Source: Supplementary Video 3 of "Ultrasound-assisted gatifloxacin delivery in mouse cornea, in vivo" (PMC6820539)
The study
The authors put gatifloxacin eye drops on mouse corneas, with or without prior ultrasound, and map the drug in 3D by two-photon microscopy, using the drug's own fluorescence.

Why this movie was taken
It is the in vivo case without ultrasound, for comparison with a treated eye. A 6-week-old male Balb/c mouse under gas anaesthesia received one drop of 0.3% gatifloxacin for 10 min, then a PBS wash. Green is emission at 455-680 nm (790 nm excitation), which includes both gatifloxacin and tissue autofluorescence; no dye was added. Single panel, en-face view, 310 × 310 µm (512 × 512 pixels). Successive images are different depths, 2 µm apart, so this is a scan through the tissue, not a time course. The live cornea is curved, so one flat image can cut through several depths at once. Some frames in the file are repeats. No depth, clock or scale bar is visible in the frames supplied.

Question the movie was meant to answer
Without ultrasound, where is green fluorescence found across and through the cornea after 10 min with the drug, and how does it vary with depth?

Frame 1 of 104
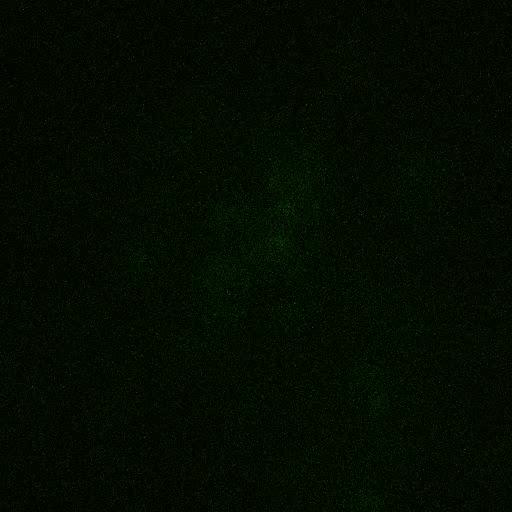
The mouse cornea is a clear wall of stacked layers. Its outer epithelium has flat superficial cells sealed by tight junctions, then wing cells, then columnar basal cells. Below lies a thicker collagen stroma with scattered keratocytes, and a single-layered endothelium faces the aqueous humour. The superficial junctions keep out tears, microbes and most drops, so a drug must cross cell membranes or slip between cells before reaching the watery stroma. Gatifloxacin, a small zwitterionic fluoroquinolone with moderate lipid solubility, is known to enter corneal tissue to some extent. This scan asks how far it gets in 10 minutes when ultrasound has not loosened the barrier. Its own fluorescence is the readout, but NAD(P)H, flavins and other native fluorophores can contribute to the same band.

In this first plane the tissue gives almost no signal: only dim, diffuse patches near the middle and a few fainter ones to one side, with no cell borders or nuclei. Probably the focus is just grazing the top of the curved cornea, where residual drug or superficial cells begin to emit. A plane deep in weakly fluorescent tissue would look similar, so neither the depth nor poor uptake can be inferred yet.

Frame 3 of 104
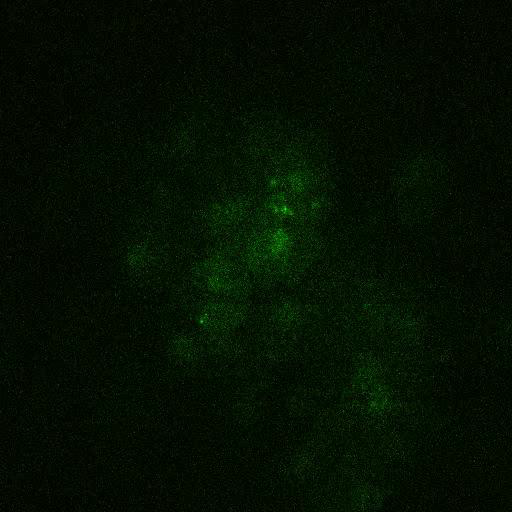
The focus is probably entering the outermost epithelium at the top of the dome. Over planes about 4 µm apart, the faint patches brighten in place, sharpen and are joined by new ones, mostly near the middle. A scan approaching from the aqueous side should meet the curved wall at its periphery first, so this pattern weakens the earlier deep-plane alternative, though without a depth reading it doesn't exclude it. The dark surroundings may simply lie above the sloping surface rather than be drug-free tissue.

Several patches are tens of micrometres wide, about right for flat superficial cells, but no borders or nuclei confirm this. A few bright specks, only micrometres across, now stand out within or beside them. They could be gatifloxacin trapped in acidic lysosomes, as fluoroquinolones are in other cells, or native fluorophores in shedding cells, or drug held in surface mucus. The signal alone cannot separate these, or show that drug has passed the tight junctions.

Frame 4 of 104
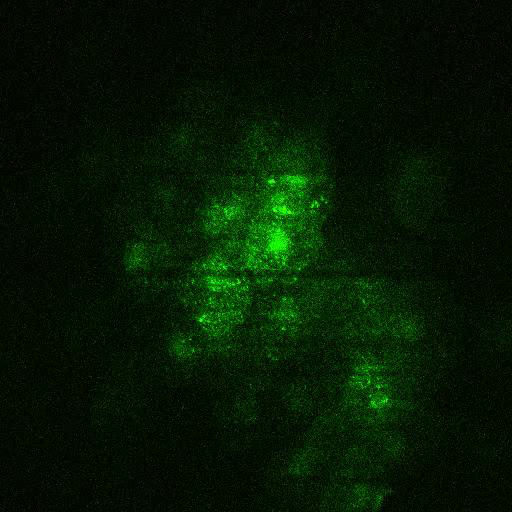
The focal plane has probably moved into the bodies of the outermost epithelial cells. Just 2 µm on, the same patches brighten strongly in place while much of the surrounding field stays dark. So steep a rise fits entry into a thin fluorescent layer, and superficial cells are only a few micrometres thick.

The tissue emits unevenly: granular patches tens of micrometres wide lie beside much dimmer areas, and some now end at fairly sharp edges that may be cell margins. Ageing superficial cells with leakier membranes could take up more gatifloxacin than their neighbours, but surface ridges or greater native fluorescence could do the same. One compact body about 14 µm across, already faintly present, is now the brightest feature; it could be a nuclear region or a rounded, shedding cell. The horizontal bands are probably movement of the living eye during scanning, not fibres or junctions. Passage beyond the surface cells is still unshown.

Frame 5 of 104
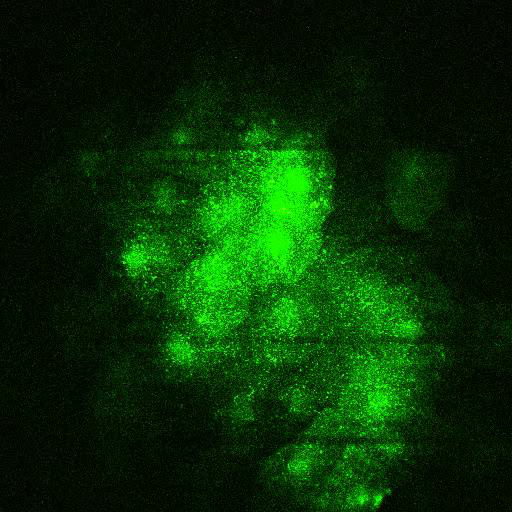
The focus is now within the superficial epithelial cells, which differ widely in fluorescence. One step deeper, the patches fill out into broad territories with sharp, partly angular edges. A dim, polygon-like outline about 40 µm across, the size of one flat superficial cell, stands apart from the intensely bright group near the middle. Slope and tilt may contribute, but such abrupt edges favour real cell-to-cell differences, in drug uptake or in native fluorescence.

Several territories contain a brighter compact body roughly 12–17 µm across. The one seen earlier keeps its place and now lies inside a larger bright area, so a nuclear region is likelier than a rounded, shedding cell. NAD(P)H and flavins usually leave nuclei dark, so bright nuclei would hint at gatifloxacin, but the cell's thicker centre or perinuclear organelles could look the same. The brightest parts seem saturated, so their drug content cannot be ranked. Entry into deeper layers remains unshown.

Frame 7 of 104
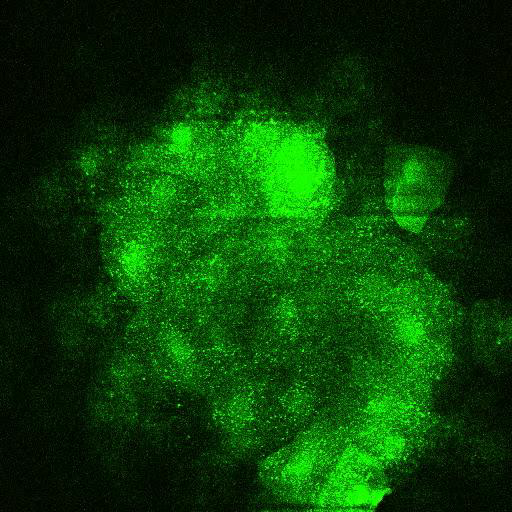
The focus is beginning to pass through the superficial cells at the dome's top while cutting more of them on its slopes. In a single 2 µm step the central bright group dims by about a third and turns grainy, while cells around it brighten, so the edges now slightly outshine the centre and the bright area reaches further out. The start of a broken ring fits a thin fluorescent layer over a convex surface entered from the tear side, and strengthens the earlier reading that the dark surroundings lie above the slope.

The strongest fluorescence at the apex therefore seems to lie within a few micrometres, as expected if superficial membranes and tight junctions hold gatifloxacin back, though surface autofluorescence could be layered similarly. The grainy central signal is still strong, so it probably comes from the lower parts of those cells rather than from wing cells.

One cell, still saturated and about 40 µm across, breaks the pattern. The isolated polygonal cell now has crisp borders and a brighter inner body about 12 µm wide, making a nuclear region more plausible.

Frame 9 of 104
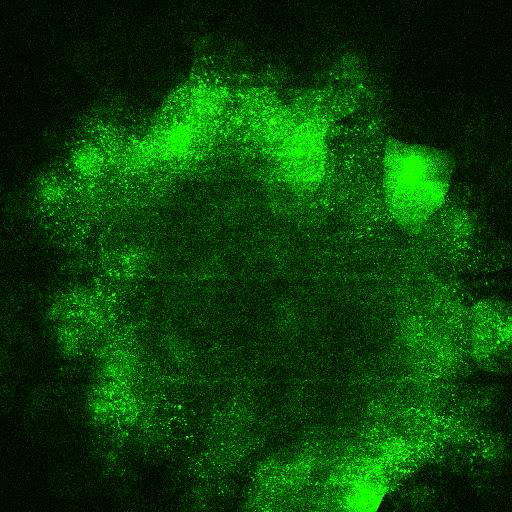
Below the dome's apex the epithelium emits much less than its surface layer. One 2 µm step deeper, the central glow has fallen by more than half to a nearly even, dim level, while the bright superficial cells form a broken ring further out. Light loss over a few micrometres of clear tissue is too small to explain this, so the underlying cells, probably wing cells, hold less fluorophore. That fits limited gatifloxacin passage beyond the surface cells, though stronger surface autofluorescence could contribute. The weak central glow shows no borders or nuclei and may be partly out-of-focus light, so it does not establish drug in wing cells.

The saturated cell that seemed an exception is now fading too, mainly on its apex-facing side, so it probably belongs to the same thin layer. The isolated polygonal cell instead brightens strongly, its central body in place and now saturated, while tissue beside it stays dim. This supports real differences between superficial cells, although local height may contribute.

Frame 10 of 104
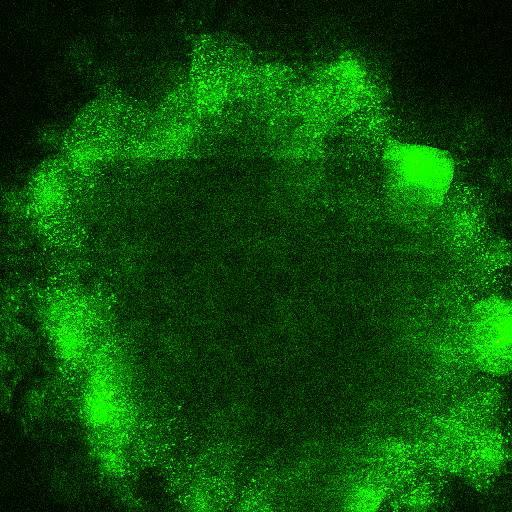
The plane now cuts the superficial cells further down the cornea's slopes, and a wider area inside them is weakly fluorescent epithelium. The inner edge of the ring has faded, including a bright block that had reached toward the apex, while cells at its outer edge brighten. The same thin layer therefore continues down the dome, again patchy from cell to cell.

The isolated polygonal cell shows this slope within itself. Its apex-facing part fades in one step while its outer part saturates, so the brightest zone has moved outward. That weakens the earlier reading of its saturated centre as a nuclear region, since some of that brightness came from where the plane crossed the tilted cell.

The straight lower limit of the ring's upper arc is probably eye movement during scanning, not a cell border. The interior remains even, without nuclei or borders, so gatifloxacin in wing cells is neither shown nor excluded.

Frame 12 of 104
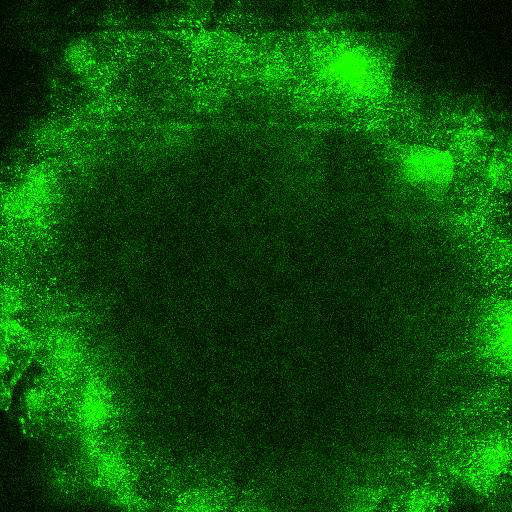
The scan continues down the cornea's slopes, and the superficial cells now lie near the edge of the field around a wider, weakly fluorescent interior. The ring's inner side fades while dim cells outside it brighten, so the strongly fluorescent layer remains thin well away from the apex.

The polygonal cell is fading in turn. Its apex-facing side retreats while its outer edge stays fixed, so that edge is probably a true cell border. Cells just beyond it are now in the plane but are only moderately bright and grainy. They lie further downslope and may only be grazed so far, so their dimness does not yet tell drug uptake or native fluorescence from local height. Upslope tilt also explains why another superficial cell now saturates, so its bright core need not be a nucleus.

At the far margin, a curved dark gap with bright specks along its rims has sharpened, perhaps a surface fold or a lifting cell edge. The interior still shows no clear cell borders or nuclei, so deeper drug entry remains unresolved.

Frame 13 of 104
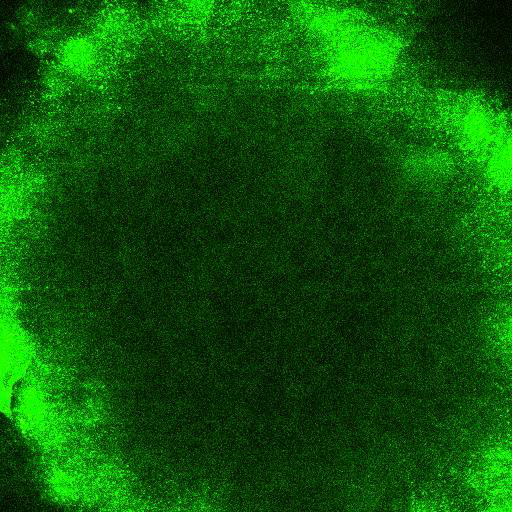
The superficial cells continue down the slope, and the plane now meets them about 10–20 µm further out on most sides. The ring's growth over the last three steps matches a dome of roughly 1.1 mm radius, on which one 2 µm step should give about 15 µm this far from the apex, so curvature accounts for the shift. Cell textures stay in register between planes to within about 1 µm, so sideways eye movement contributes little.

The polygonal cell has dropped to a faint haze in one step, so its strong fluorescence was confined to the surface layer. The cells just beyond it, moderate before, now saturate: they had only been grazed, so neighbours can be compared only when each is cut at its brightest level. Another superficial cell, about 45 µm wide, now fills out to an angular outer border.

The curved dark gap narrows and shortens between brightening flanks, favouring a shallow surface groove or lifted cell margin over a crack through the epithelium. The interior remains dim, with no clear cell outlines, so deeper gatifloxacin entry is still unproven.

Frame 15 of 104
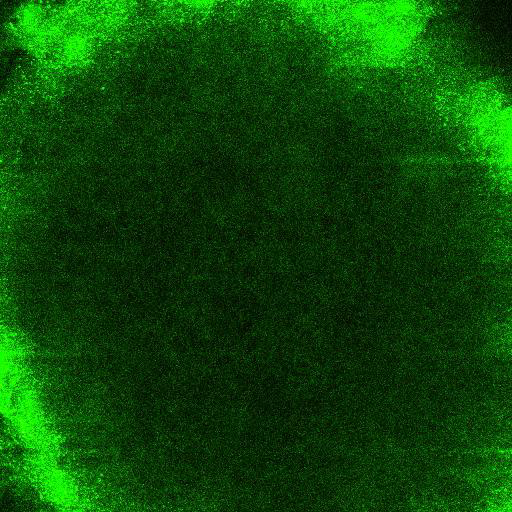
The superficial cells remain the only strongly fluorescent layer as the plane descends, and the weakly fluorescent epithelium beneath them now fills most of the field. Cells on one flank fade along their apex-facing side, while those nearer the corners brighten. The polygonal cell's last haze has shrunk to a faint streak.

On the far flank, the bright cells form a continuous band about 20–30 µm wide. With the curvature seen in the ring's growth, that oblique cut corresponds to a layer only about 3–5 µm deep, including optical blur: one or two flat cells. This favours gatifloxacin held at the surface barrier, though surface autofluorescence could be confined there too. The curved dark gap is no longer clear, consistent with a shallow groove or lifted margin.

Counting only distinct 2 µm planes, the centre now lies about 14 µm below the apex, so it is still epithelium. Its low signal is no longer quite even: a few faint dark spots about 5 µm across begin to show, possibly the first wing-cell nuclei. Drug there remains unresolved.

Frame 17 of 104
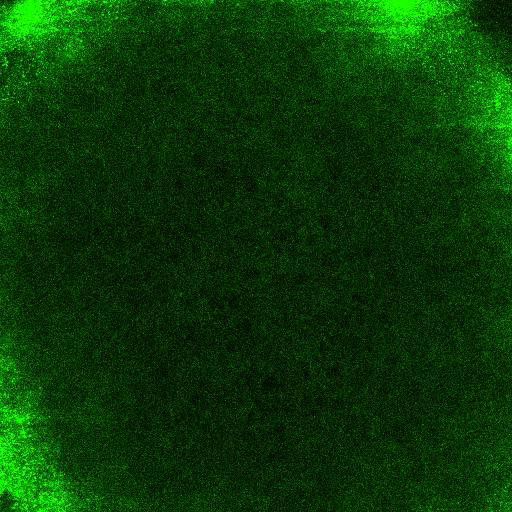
The superficial cells are leaving the field as the plane descends, and the epithelium beneath them is showing its first clear cellular texture. On the flank with the continuous band, the upslope part fades and the remaining cells lie nearer the corner, grainier and less saturated. The bright blocks along another margin shrink toward the edge too. The layer now sits roughly 185 µm from the apex where it is clearest, and the centre is about 16 µm deep, probably among wing cells.

There, dark spots roughly 5 µm across interrupt the dim signal. The faint texture partly repeats that of the plane just above, in the same places, which random noise would not do. They are probably nuclei surrounded by weakly fluorescent cytoplasm, which would mean some of the glow arises in these cells rather than being blur from the surface. Even so, NAD(P)H and flavins could produce this pattern without gatifloxacin, so it does not prove drug entry.

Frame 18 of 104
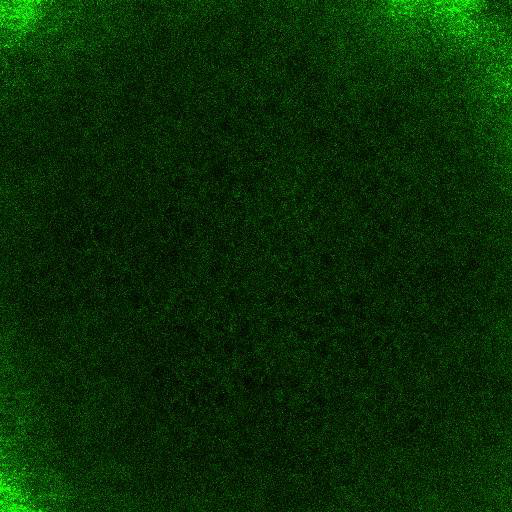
The wing cells are coming into view as the superficial cells slip out at the corners. Dark spots about 5 µm across are now more numerous and distinct, scattered through the middle of the field, some with faintly brighter surrounds. Their size suits nuclei within weakly fluorescent cytoplasm. They appear mainly where the dome is cut deepest, as expected for a cell layer beneath the surface, and many keep their places from the plane 2 µm above, so they are real bodies a few micrometres deep rather than noise. Some of the glow therefore arises in these cells rather than being blur from above.

The flank cells have faded sharply, and the centre now lies about 18 µm below the apex. Dim cytoplasm with dark nuclei is what NAD(P)H and flavins alone would give. In earlier work with this drug in living mice, the layers below the surface were close to their own autofluorescence 10–15 minutes after the drop (PMC4853790), so any gatifloxacin here is probably minor; an undrugged cornea would be needed to tell.

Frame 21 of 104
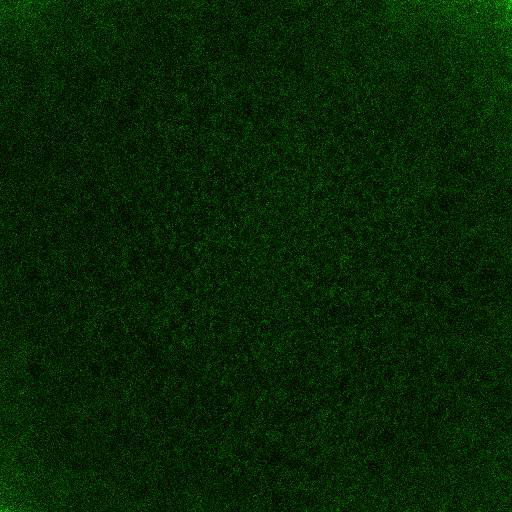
The wing-cell layer follows the dome outward, as the surface layer did, while the superficial cells all but leave the field. Their bright corner patches fade to a faint haze over about two planes. The dark spots, previously gathered in the middle, now also lie out toward the flanks, still roughly 5 µm across. Many can be found again in the next plane but are lost after two or three, so each is only a few micrometres deep, as a flattened nucleus in dim cytoplasm should be.

At the apex, now about 22 µm down, the texture is a finer, faint mottle with fewer clear spots, so these are probably deeper wing cells or the tops of the smaller basal cells. The central glow persists as the surface layer recedes, which favours emission from these cells over blur from above. There is still no strong fluorescence beneath the surface cells, but weak gatifloxacin entry cannot be separated from autofluorescence.

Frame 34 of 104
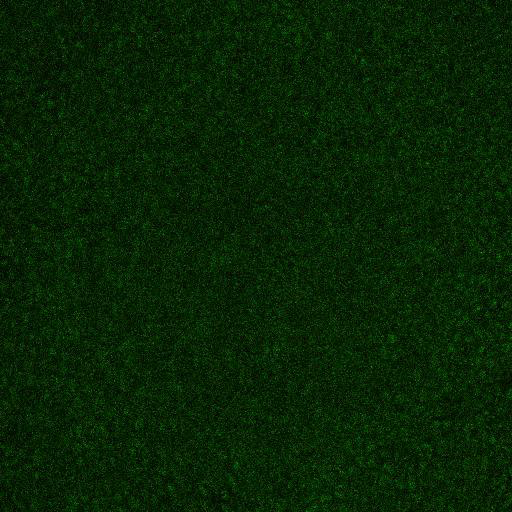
The plane has crossed what are probably the basal cells, and at the apex it is nearing the base of the epithelium. The last superficial haze leaves the corners early. The dark spots then give way to a dense mottle of faintly brighter spots, roughly 3–5 µm across, which is clearest midway and spreads outward. By the end it persists mainly toward the flanks, while the centre is smoother and slightly dimmer. That outward shift again fits a layer following the dome, and many spots keep their places between neighbouring planes, so they are real structures a few micrometres deep.

Small, closely packed basal cells could give this fine pattern, with the spots perhaps clusters of mitochondria rich in NAD(P)H and flavins, or drug held in organelles. The centre is now about 38 µm below the apex, plausibly just above the basement membrane, but no nerves or keratocytes confirm this. No second strongly fluorescent layer appears beneath the surface cells: the mean signal stays almost level from about 18 µm downward, so gatifloxacin here is below or masked by the faint tissue signal, not proven absent.

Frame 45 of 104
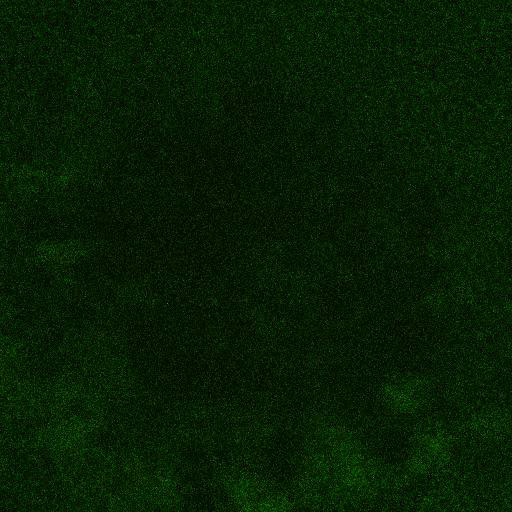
The plane has probably crossed from the basal epithelium into the anterior stroma. The fine mottle retreats to the flanks and fades, then hazy patches appear below the dome's centre, first faintly at about 42–44 µm beneath the apex. Over the next few 2 µm steps they form a broken ring that opens around a darker interior, now nearly 200 µm wide. A thin, curved layer would do this, and its depth is about the thickness of mouse epithelium.

The layer is much dimmer than the superficial cells. Its patches, some 20–40 µm across without crisp cell borders, could be the first keratocytes, or material at the basement membrane or sub-basal nerves. Gatifloxacin held there would mean some crossed the epithelium, but autofluorescence fits equally. The interior is darker but not empty: above the level of the empty field outside the cornea it still emits about half as much as the deeper epithelium, as displayed. Collagen's second harmonic (395 nm) lies outside the band, so this may be weak matrix or cell autofluorescence, a little drug, or background light. It shows no strongly drug-filled stroma, though light loss could contribute.

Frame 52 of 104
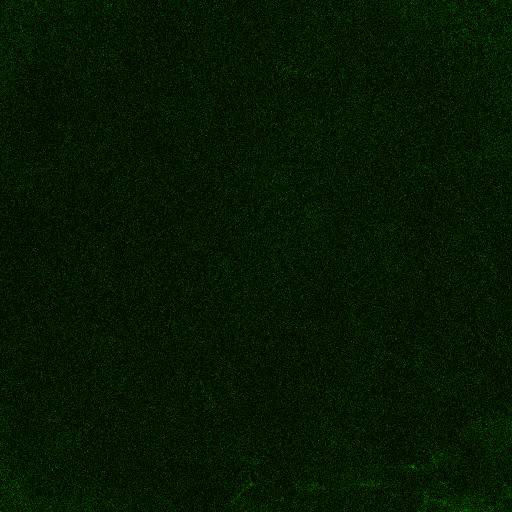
The focal plane has probably passed into the anterior stroma across nearly the whole field. The hazy layer keeps retreating outward, leaving only faint remnants near the corners, as a thin curved sheet should. Inside it, a few dim patches about 15–25 µm across come and go. One beneath the flank holds its place for two neighbouring planes before vanishing, so it is probably a thin structure rather than noise, and its size suits a flat keratocyte.

Along one margin, just inside the fading haze, fine streaks about 15–25 µm long and a few micrometre-sized points are present in the last two planes. Keratocyte processes or thin nerve fibres are plausible, but eye movement could stretch the horizontal ones. Their position beneath the haze makes a basal epithelial or basement-membrane origin for the haze somewhat likelier than keratocytes.

The stroma between them keeps a weak, steady signal, about half that of the deeper epithelium above the empty-field level. Its evenness gives no sign of a drug front, and weak structures remain detectable, so light loss is unlikely to explain all of the drop. Small amounts of drug in the matrix or the sparse structures cannot be separated from autofluorescence.

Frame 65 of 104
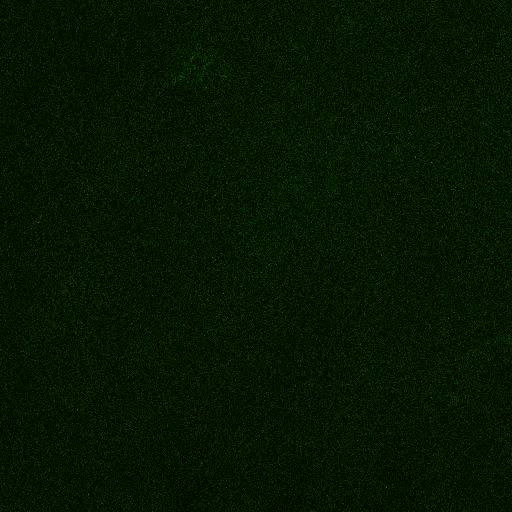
The focal plane is now probably well inside the stroma, where sparse, thin cells stand out from a weak, even matrix signal. The last haze at the corners disappears early, and the streaks and points beneath it fade at about the same stage, so they probably belong to the stroma's outermost part or to nerves near the epithelial base.

Deeper down, about 66–72 µm below the apex, two branched cells appear on one flank, with a shorter streak nearer the middle. Each is roughly 30–40 µm across, with irregular arms around dark gaps, and fades within three or four planes, so it is only about 4–8 µm deep. Thin, branching cells lying flat between collagen lamellae fit keratocytes, though resident macrophages could look similar; a dark gap could be a nucleus. As they fade, another grainy patch about 35 µm wide appears near another margin and sharpens over two planes, with small dark gaps of its own.

A very faint, broad central glow does not spread outward as a curved layer would, so it may be uneven illumination or background. No drug-filled stroma is evident, and gatifloxacin in these cells remains inseparable from autofluorescence.

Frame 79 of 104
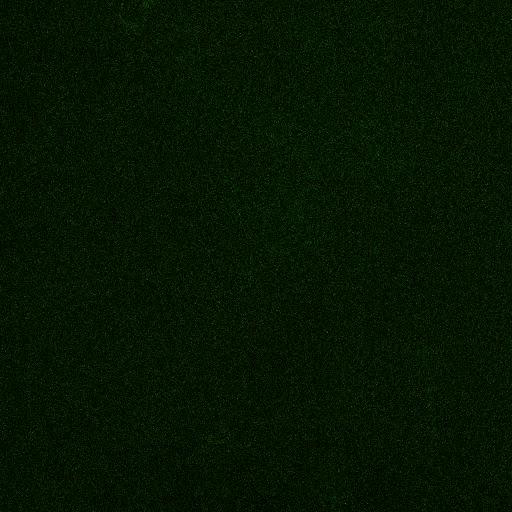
The focal plane is probably still descending through the stroma, passing one thin, scattered cell after another. The grainy patch described last is lost almost at once, then several small patches appear together. The clearest, about 15–25 µm across with irregular, arm-like extensions, lie on one flank and nearer the middle. The flank patch fades as the central one strengthens, and both are soon gone. A single curved sheet would cross the centre first and the flank later, so these cells probably lie at different levels, as keratocytes do between collagen lamellae, though resident macrophages could look similar. Another patch then appears at one margin and persists into the current plane, as a bright curved rim around a dark centre about 10–15 µm wide, perhaps cytoplasm around a nucleus; there is only a faint trace near the opposite side.

No continuous cell layer suggests the endothelium yet. The matrix between cells keeps the same weak, nearly constant signal and the same stationary central glow. Such flatness gives no sign of gatifloxacin falling off with depth through the stroma, but cannot exclude a small, even amount. Signal in the patches may be autofluorescence alone.

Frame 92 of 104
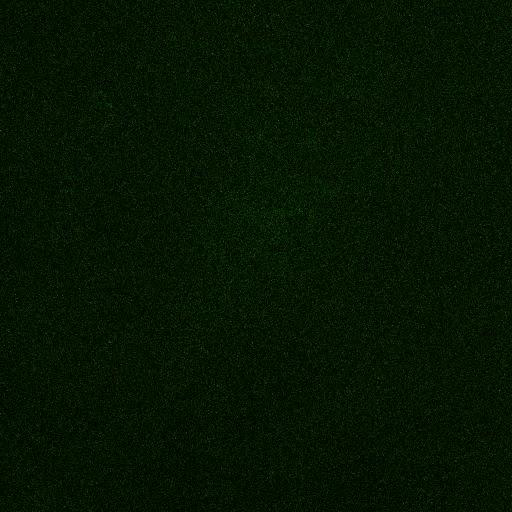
The focal plane has probably crossed the deep stroma and may now be reaching the endothelium at the dome's apex. The last marginal patch is lost almost at once, and several planes then show little but the weak matrix signal and the faint broad glow, as expected of collagen with few cells. Late in the interval, a diffuse patch roughly 60–80 µm across strengthens near the middle over successive images, and now holds a few faint streaks.

The surface layer and the basal haze also began centrally, so a curved sheet is plausible. Counting distinct 2 µm steps, this plane lies about 110 µm below the apex, close to the roughly 100 µm thickness reported for the mouse cornea (PMC4853790). Endothelial cells are rich in mitochondria, so NAD(P)H and flavins alone could make them visible; gatifloxacin need not have arrived. No cell mosaic shows, and a deep keratocyte or uneven background remains possible. Outward spread into a ring would favour endothelium. A tiny separate patch on one flank may be another keratocyte.

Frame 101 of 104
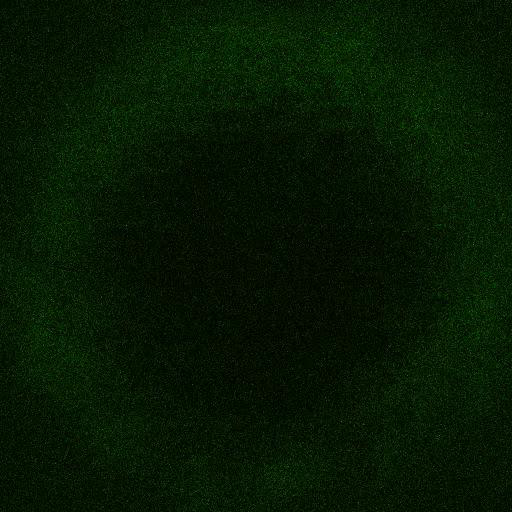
The focal plane has probably passed through the endothelium at the dome's apex and entered the aqueous humour. About 116 µm below the apex the central patch peaks, roughly as bright as the deeper epithelium, then begins to dim below its middle. It then opens into a ring around a dark interior about 190 µm wide. This is the outward spread predicted for a curved sheet, so a lone deep keratocyte is now unlikely. With a back-surface radius of about 1.3 mm, the ring's width corresponds to a layer roughly 5 µm deep, including blur, which suits a single layer of flat cells.

No cell mosaic resolves, and the layer is far dimmer than the superficial epithelium. Mitochondrial NAD(P)H and flavins could account for it; some gatifloxacin may have arrived, but the signal cannot show that.

The interior is now clearly darker than the stroma was, so the stroma's weak, even signal and its central glow came largely from tissue rather than detector background. Any drug in the aqueous is below detection; earlier work with this drug also found almost no signal there (PMC4853790).

